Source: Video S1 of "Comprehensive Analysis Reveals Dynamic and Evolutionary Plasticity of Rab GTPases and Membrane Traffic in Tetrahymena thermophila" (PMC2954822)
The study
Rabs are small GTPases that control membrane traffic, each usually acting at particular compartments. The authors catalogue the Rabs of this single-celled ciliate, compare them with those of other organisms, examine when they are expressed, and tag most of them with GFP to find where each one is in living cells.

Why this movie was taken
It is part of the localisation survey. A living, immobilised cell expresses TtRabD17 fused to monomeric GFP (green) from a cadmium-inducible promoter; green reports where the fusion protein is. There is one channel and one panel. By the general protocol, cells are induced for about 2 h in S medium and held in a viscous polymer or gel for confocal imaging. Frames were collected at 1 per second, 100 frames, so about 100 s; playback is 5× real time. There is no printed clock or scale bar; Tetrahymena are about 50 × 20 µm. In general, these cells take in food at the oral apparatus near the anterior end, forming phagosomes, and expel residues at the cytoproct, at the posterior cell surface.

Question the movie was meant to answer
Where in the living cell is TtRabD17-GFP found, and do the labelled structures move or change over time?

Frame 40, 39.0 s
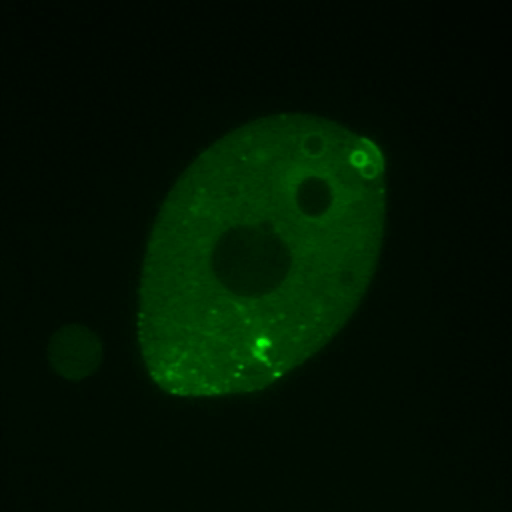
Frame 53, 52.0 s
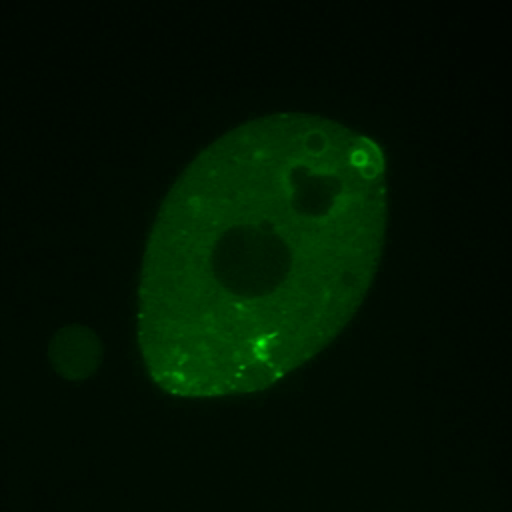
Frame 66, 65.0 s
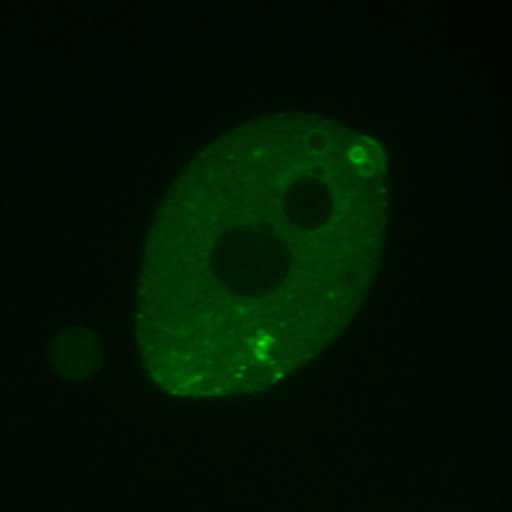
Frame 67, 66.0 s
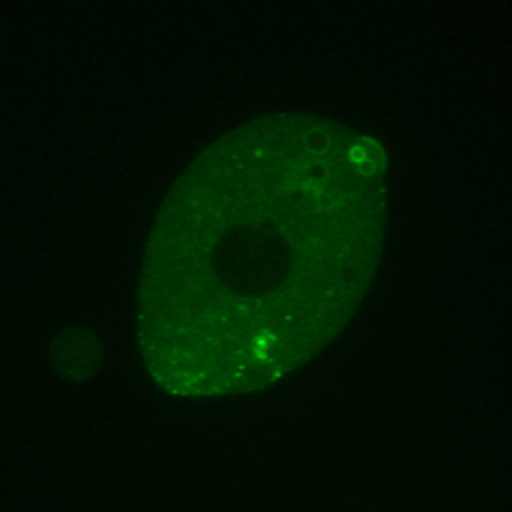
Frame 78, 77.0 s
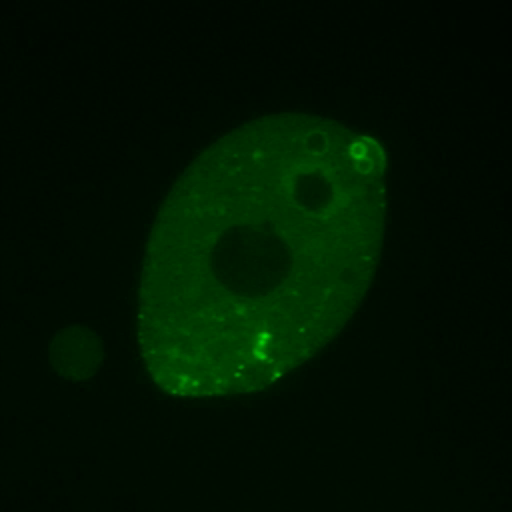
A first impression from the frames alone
The contractile vacuole aborts a discharge: sealed side compartments swell, then fuse back into the full bladder. Seen: side lumens appear beside a full round bladder from about 40 s and swell to 48 s while the bladder does not grow. At 50 s they open into it with no collapse between. The lobed lumen rounds up to about twice the usual cross-section and empties only at 66 s. In the other three discharges side lumens appear and the bladder empties within a few seconds. Inference: sealing off the collectors and opening the pore are separable steps, the seal is reversible, and normal full size is not the trigger for discharge. The cause of the missed opening is unknown; induced Rab expression, immobilisation or confocal illumination could contribute.

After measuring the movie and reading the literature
A cell's water pump misses a beat
Once in one Tetrahymena cell, the water-expelling bladder rounded up beside swelling side spaces as if about to empty, did not visibly empty, joined those spaces, grew to roughly twice its usual cross-section and emptied about a beat late.

Tetrahymena bails out water with a contractile vacuole: a bladder fed by collecting channels that empties through a pore. Here it is only a dark, unlabelled space in one optical plane. Sealing of the channels and opening of the pore therefore cannot be tested directly, and there is no uninduced control.

The bladder approaches discharge five times and empties four times; one approach in this one cell is missed. Intervals between emptyings are 16, 40 and 19 s. In the three ordinary beats the bladder peaks at 1134-1291 pixels in section, shrinks slightly and vanishes about 4 s later. Small side lumens appear only in the last 1-2 s.

In the long interval the bladder peaks at 1090 pixels in frame 39 and rounds, and side lumens appear by frames 41-42. No emptying follows. For seven frames the bladder stays at 1003-1038 pixels while the lumens reach 408 and 261 pixels. They then join it, left side first, without collapse. The joined space expands to 2401 pixels, rounds again and empties after frame 66.

A hidden full discharge is very unlikely: volume before emptying, divided by elapsed time, is 1620, 1834 and 1588 cubic pixels per second. The nucleus is stable, so focus and drift do not explain the event.

Several measurements cut the other way. Dark area falls 7% at the joining, so a small leak is possible. The walls are blurred: at the threshold used, the three spaces touched in several frames and were divided by a watershed. In-plane volume rises slowly before joining and quickly afterwards, so some fluid lay outside the plane. The missed peak was 4-16% smaller than those that emptied. This last point weakens the first reader's claim that usual size is not the trigger. What remains is that for about 15 s the joined bladder exceeded every ordinary peak without emptying, so size alone was not sufficient in this event.

The best reading is a skipped discharge followed by a successful second attempt. Reversible sealing is a good inference, since the bladder stopped growing beside growing lumens; it is not shown. The cause is untested.

No beat was missed in four discharges in movies S2 and S3, where side lumens are unresolved. The source paper does not mention the event in the passages and figures examined (Figures 2, 5 and S4). The nearest paper opened describes Dictyostelium copine mutants whose oversized vacuoles persist and may refill before emptying; trypanosome vacuoles lose most collector connections when full. What is new is one live example in Tetrahymena, of a largely known kind.

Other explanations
1. Hidden full discharge near frames 49-51: about 3%. An ordinary emptying leaves no round bladder for 2-3 frames; volume per elapsed time also argues against it.
2. Partial discharge near 48-50 s: about 10%. The 7% area fall is in its favour; it is within shape and threshold error, and sphere volumes across the fusion are not additive, so it is not excluded.
3. Side lumens joined to the bladder out of plane throughout: about 20%. For: walls are blurred and below threshold in several frames, and in-plane volume misses some fluid. Against: the bladder does not grow while the left lumen grows about eightfold, and wall ridges vanish within 1-4 s.
4. Focus or cell movement: below 3%; nucleus stable.
5. Side lumens are unrelated vacuoles: about 5%. They lie where lumens appear around other discharges (frames 10-12, 85-86) and join the refilling bladder (frames 13-14, 29-30, 87-88).
6. No real attempt: the bladder paused and its collectors filled because it was still short of threshold. About 15% (overlaps with the main reading). For: the missed peak is the smallest of the five. Against: rounding and side lumens match the last seconds before other discharges, and emptying still did not follow at larger size.
7. Cause (mount, light, cadmium, TtRabD17 overexpression, pore obstruction): not distinguishable.

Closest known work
Nearest opened: PMC7262877. Dictyostelium copine A knockouts have oversized contractile vacuoles that persist 2-3 times longer and can shrink and re-expand without full emptying. Same: delayed discharge and oversized vacuole. Different: mutant amoeba; no side compartments that swell beside a full bladder and then rejoin it.
PMC11287019 (opened): the full round vacuole of Trypanosoma cruzi keeps few spongiome connections at discharge. Same: collectors disconnect near full size. Different: fixed cells, no aborted cycle.
PMC3315810 (tried, unavailable): Rab8a and exocyst in Dictyostelium vacuole discharge, known from its title only.
Recalled, not opened, so a lead only: Paramecium work (Allen, Naitoh, Tani, Tominaga) on canals separating before expulsion and isolated vacuoles rounding and slackening without expelling fluid.
Left as new: one live example in an intact Tetrahymena cell of side lumens swelling, rejoining a full bladder and a late, oversized discharge. Searches 8, 9, 15, 16, 27-29, 32, 33, 36 found no open report of this.

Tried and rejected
First segmentation merged background with the bladder; the second cropped off the side lumens; a check replaced both. Sphere volumes across fusion were rejected as a leak test because lobed shapes break the assumption. Looked for missed beats in S2 and S3: none of 4. Sampled S5-S7: none usable. The first reader's 'normal full size is not the trigger' was narrowed because the missed peak is the smallest of the five; its 'few seconds' between side lumens and emptying is 1-2 s in-plane.

